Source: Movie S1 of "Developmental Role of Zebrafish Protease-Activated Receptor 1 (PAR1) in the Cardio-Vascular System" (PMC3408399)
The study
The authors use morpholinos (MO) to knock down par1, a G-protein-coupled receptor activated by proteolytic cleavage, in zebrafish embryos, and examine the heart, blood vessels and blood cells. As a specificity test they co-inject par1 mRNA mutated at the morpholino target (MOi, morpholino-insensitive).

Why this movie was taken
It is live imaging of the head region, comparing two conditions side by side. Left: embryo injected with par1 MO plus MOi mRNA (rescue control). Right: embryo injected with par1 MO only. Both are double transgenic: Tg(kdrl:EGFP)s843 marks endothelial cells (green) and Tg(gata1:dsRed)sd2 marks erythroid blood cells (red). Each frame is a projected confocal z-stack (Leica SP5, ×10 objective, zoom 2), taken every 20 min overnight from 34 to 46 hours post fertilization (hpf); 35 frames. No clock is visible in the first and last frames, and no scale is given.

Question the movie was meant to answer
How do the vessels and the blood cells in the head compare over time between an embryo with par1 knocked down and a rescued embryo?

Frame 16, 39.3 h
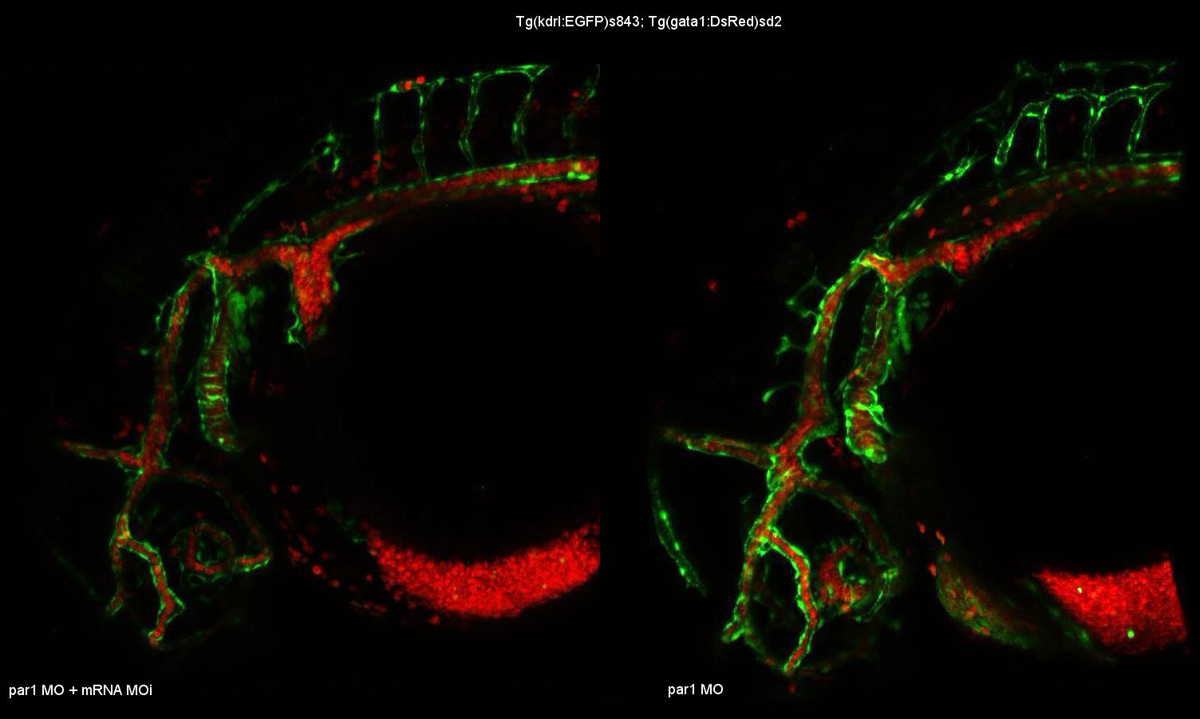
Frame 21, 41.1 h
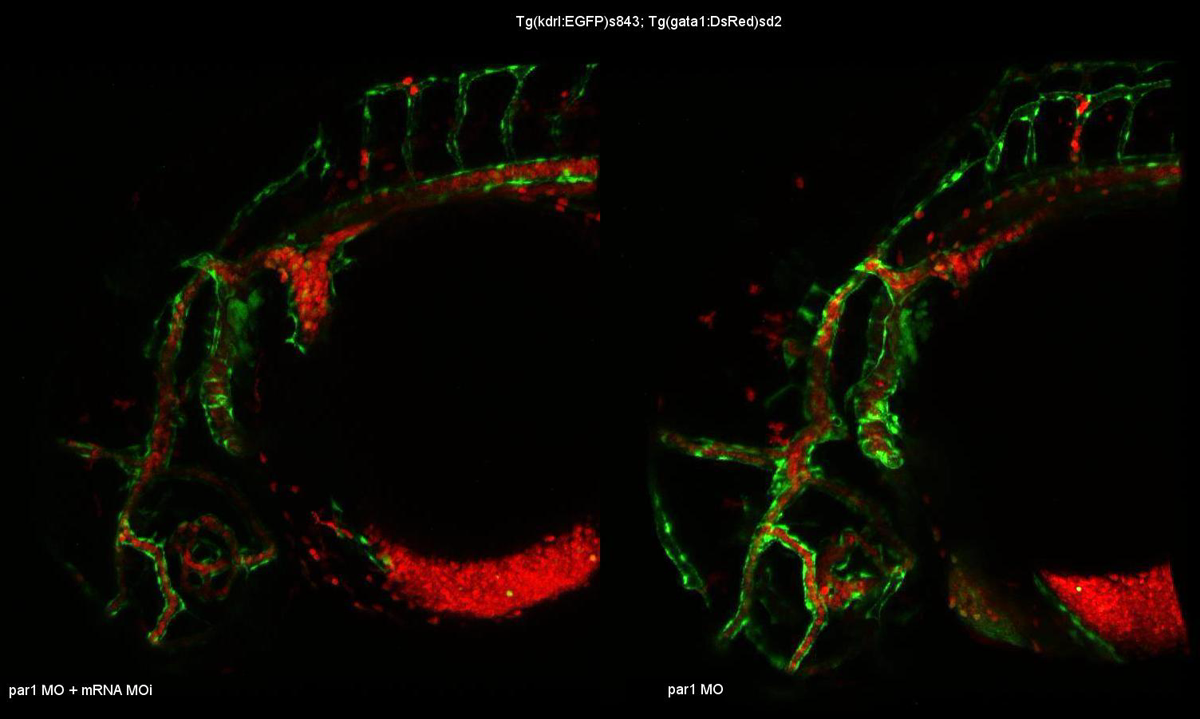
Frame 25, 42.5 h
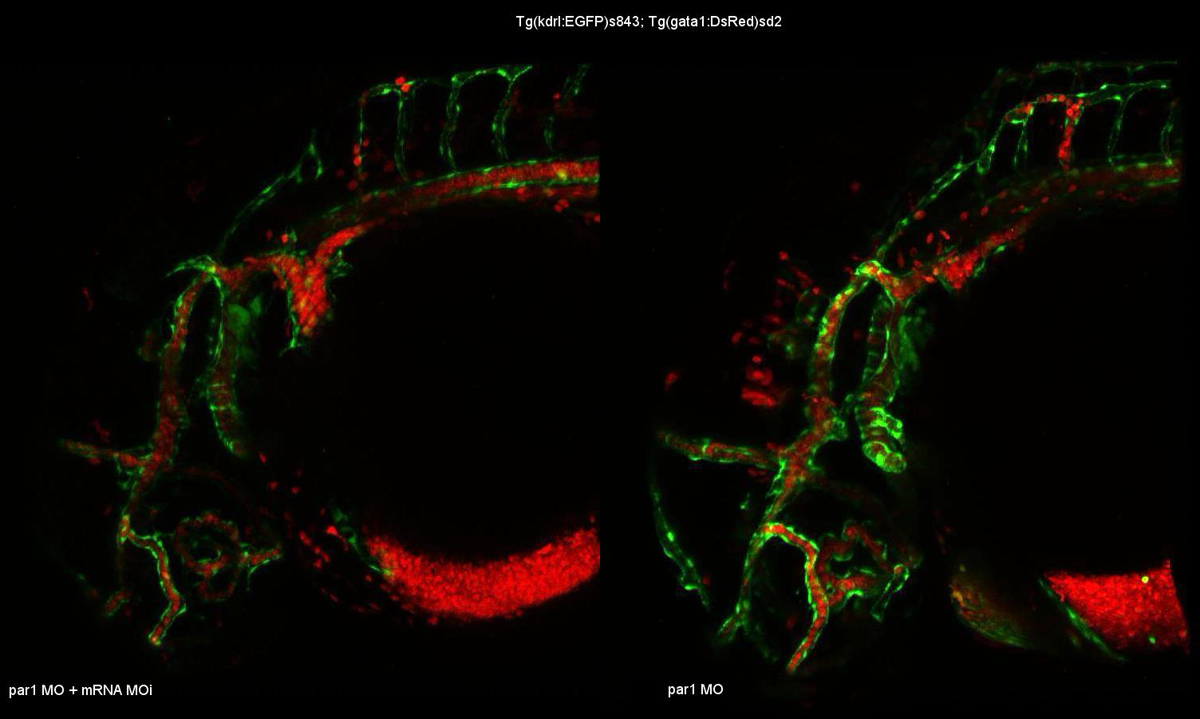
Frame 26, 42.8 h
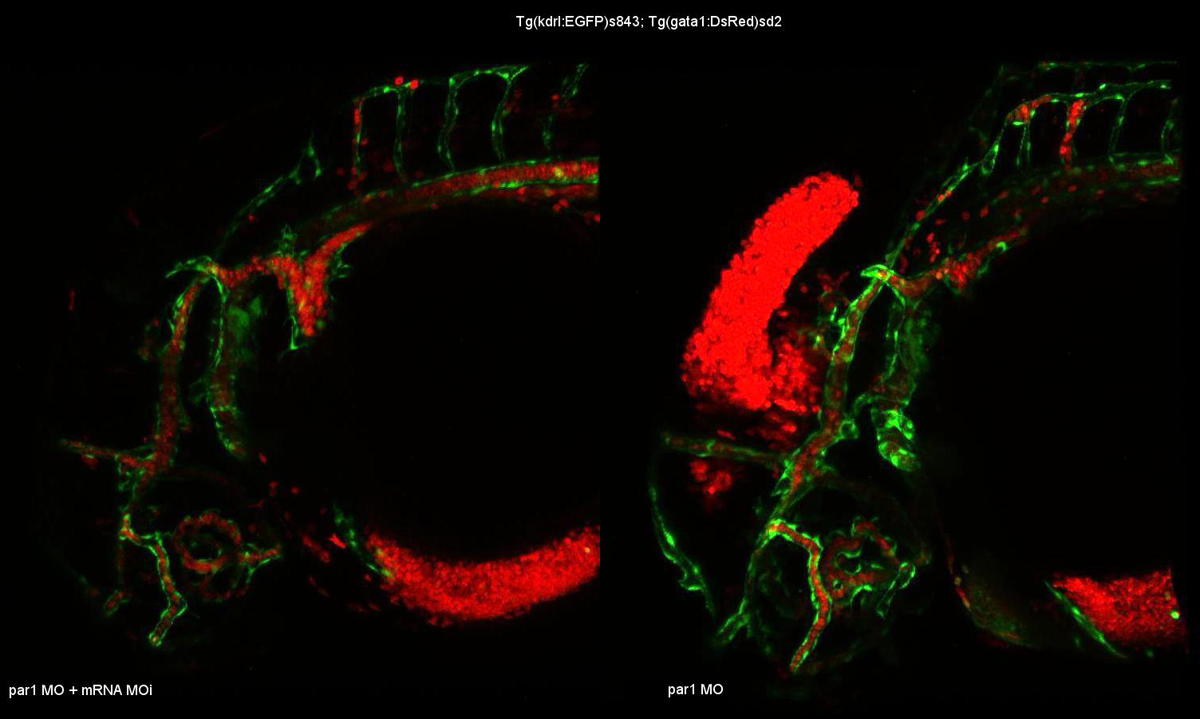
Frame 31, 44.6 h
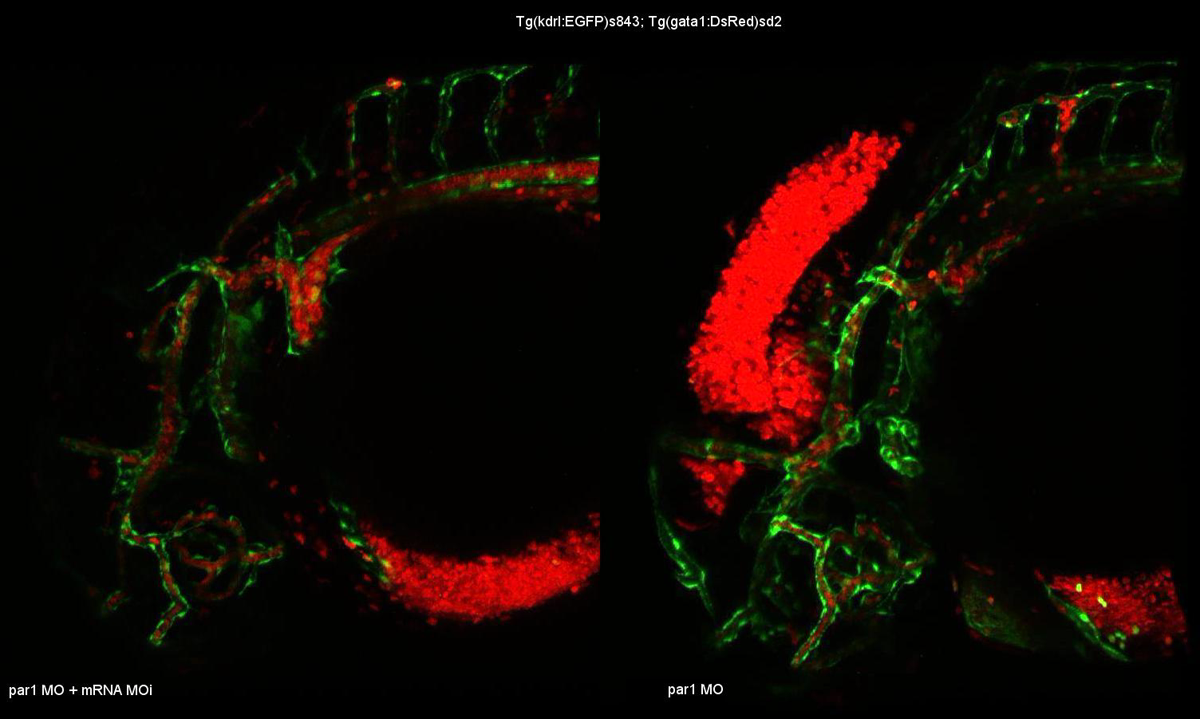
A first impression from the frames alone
More than one extravascular dsRed cluster precedes the burst, so the pouch may not be the rupture site. Frames: besides the loose patch at the swollen sprout, dsRed cells gather near the rostral end of the head vein at 41.1-41.4 h and at a rostral hindbrain spot by 41.8 h. The bright cluster just before the burst, at 42.5 h, lies closer to this rostral spot than to the pouch. A rounded EGFP-lined loop remains near the pouch at 43.2 h instead of vanishing. Inference: either several sprouts leak nearly together, which points to a general wall weakness, or a rostral sprout is the true source and the pouch is an intact dilation. Projection may merge clusters at different depths.

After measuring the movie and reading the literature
One brain sprout leaks first; second unsettled
In one zebrafish embryo lacking the thrombin receptor, loose blood cells gather beside one newly opened brain vessel sprout about 100 minutes before a massive bleed, while a second leak, and which vessel finally burst, cannot be settled from this movie.

Where does blood first escape in the par1 morphant's hindbrain? Depth and fast imaging, which a firm answer needs, are missing; the count is one embryo.

About four vessel sprouts project from the head vein, without visible blood until 40.7 h. At 41.1 h one becomes a blood-filled pouch and loose red cells appear outside it. The red area there is 0-4 px for twenty frames, then 183, 307, 307, 193 and 114 px. Four of these values exceed the maximum of 168 px among 6,500 background windows. So 1 of about 4 sprouts shows a firm, persistent cell group, about 100 minutes before the flood.

The first reader proposed other sites. The cluster at the rostral end is real: 245 px, above every background window, but for one frame only. It is stellate like roaming cells and no vessel opens beside it. The later rostral spot (139 px, one frame) is within background. I found a third candidate, the caudal neighbour of the pouch, with 143 and 130 px in the two frames before the cluster brightens and the mass follows. It coincides with a blood-filled loop, yet stays within the background range. A second leak is therefore possible but not shown.

The rescued embryo supplies a needed control. Two of its sprouts also fill with blood within one 20-minute step and become a perfused loop, without a blood mass (by eye). Blood filling and rounding are thus normal opening; only cells outside the wall suggest leakage.

The bright cluster at 42.5 h counts against the pouch by position: it lies 7 px from the tip of the rostral sprout and 60 px from the pouch. However, 99-100% of it falls inside the mass that fills a cavity one frame later, so cells may simply have collected there. The rostral sprout showed no blood beforehand; its filament vanishes in that frame, but had been equally dim in frames 14-17.

The rounded loop left after the burst is the caudal neighbour, not an intact pouch. This removes one argument for an intact pouch without proving that the pouch burst.

The interpretation therefore cannot be decided. Wall weakness is untested, and a source out of view is possible. The paper already attributes this bleeding to forming central arteries and mentions small sprouts from the head vein; its Figs 1-4, S3 and Table 2 give no order of events. Central-artery leakage that disrupts surrounding vessels is reported in beta-pix mutants (PMC5374319). What remains is a small timing detail in one embryo.

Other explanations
1. Rostral sprout is the flood source. For: bright cluster 7 px from its tip, filament disappears in the same frame. Against: no blood in it before; cluster lies inside the cavity filled next. About 0.2.

2. Several sprouts leak nearly together. For: a second loop with red cells beside it in frames 24-25, and the rostral-end cluster. Against: caudal values within background; rostral cluster lasts one frame; loop filling is normal in the rescued embryo. About 0.45 that any second sprout leaks; overlaps the other explanations.

3. Caudal cells drifted from the pouch, or the second sprout was damaged by leaked blood, as said for fn40a mutants. For: three-frame delay. Not excluded; about 0.35.

4. Flood source out of view (other side, midline or depth). For: one-frame fill, lateral projection. About 0.3.

5. Roaming dsRed cells explain the clusters. For the 41.8 h spot about 0.75; rostral end about 0.5 (its size exceeds 6,500 background windows); caudal about 0.25; pouch under 0.05.

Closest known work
PMC5374319 (opened) is nearest: beta-pix fn40a mutants, overlapping reporters; time-lapse (n>5) where blood cells 'frequently leaked out from the central arteries to form hematomas, resulting in further inflammation and disruption of the surrounding vessels', with permeability raised at 36 hpf before evident bleeding. Same: CtA origin, timing, leak before obvious bleeding. Differs: gene; no sprout-by-sprout timing in the passages read. Left as new: only that, in one par1 morphant, one sprout shows loose cells about 100 min before the flood.

PMC3408399 (opened, source): names CtA and PHBC sprouts.

PMC6550036 (search passages opened): dyrk1aa mutants, hemorrhage with hindbrain CtA defects.

PMC13680834 and PMC12810955 (abstracts only): arap3 dilation with hemorrhage; glial betaPix.

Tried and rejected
My earlier reading that ballooning marks failing sprouts: withdrawn, the rescued embryo's sprouts also fill. Caudal loop as a firm second leak: downgraded, below the null maximum. Rostral end as ordinary background: not fully supported, it exceeds all 6,500 null windows in one frame. Bright cluster as rupture marker: uninformative, inside the later mass. Persisting loop as intact pouch: it is the caudal neighbour. Rostral filament fading as proof: its brightness was equally low in frames 14-17. Drift: local shift under 3 px in frames 21-25, 12-13 px at the flood.

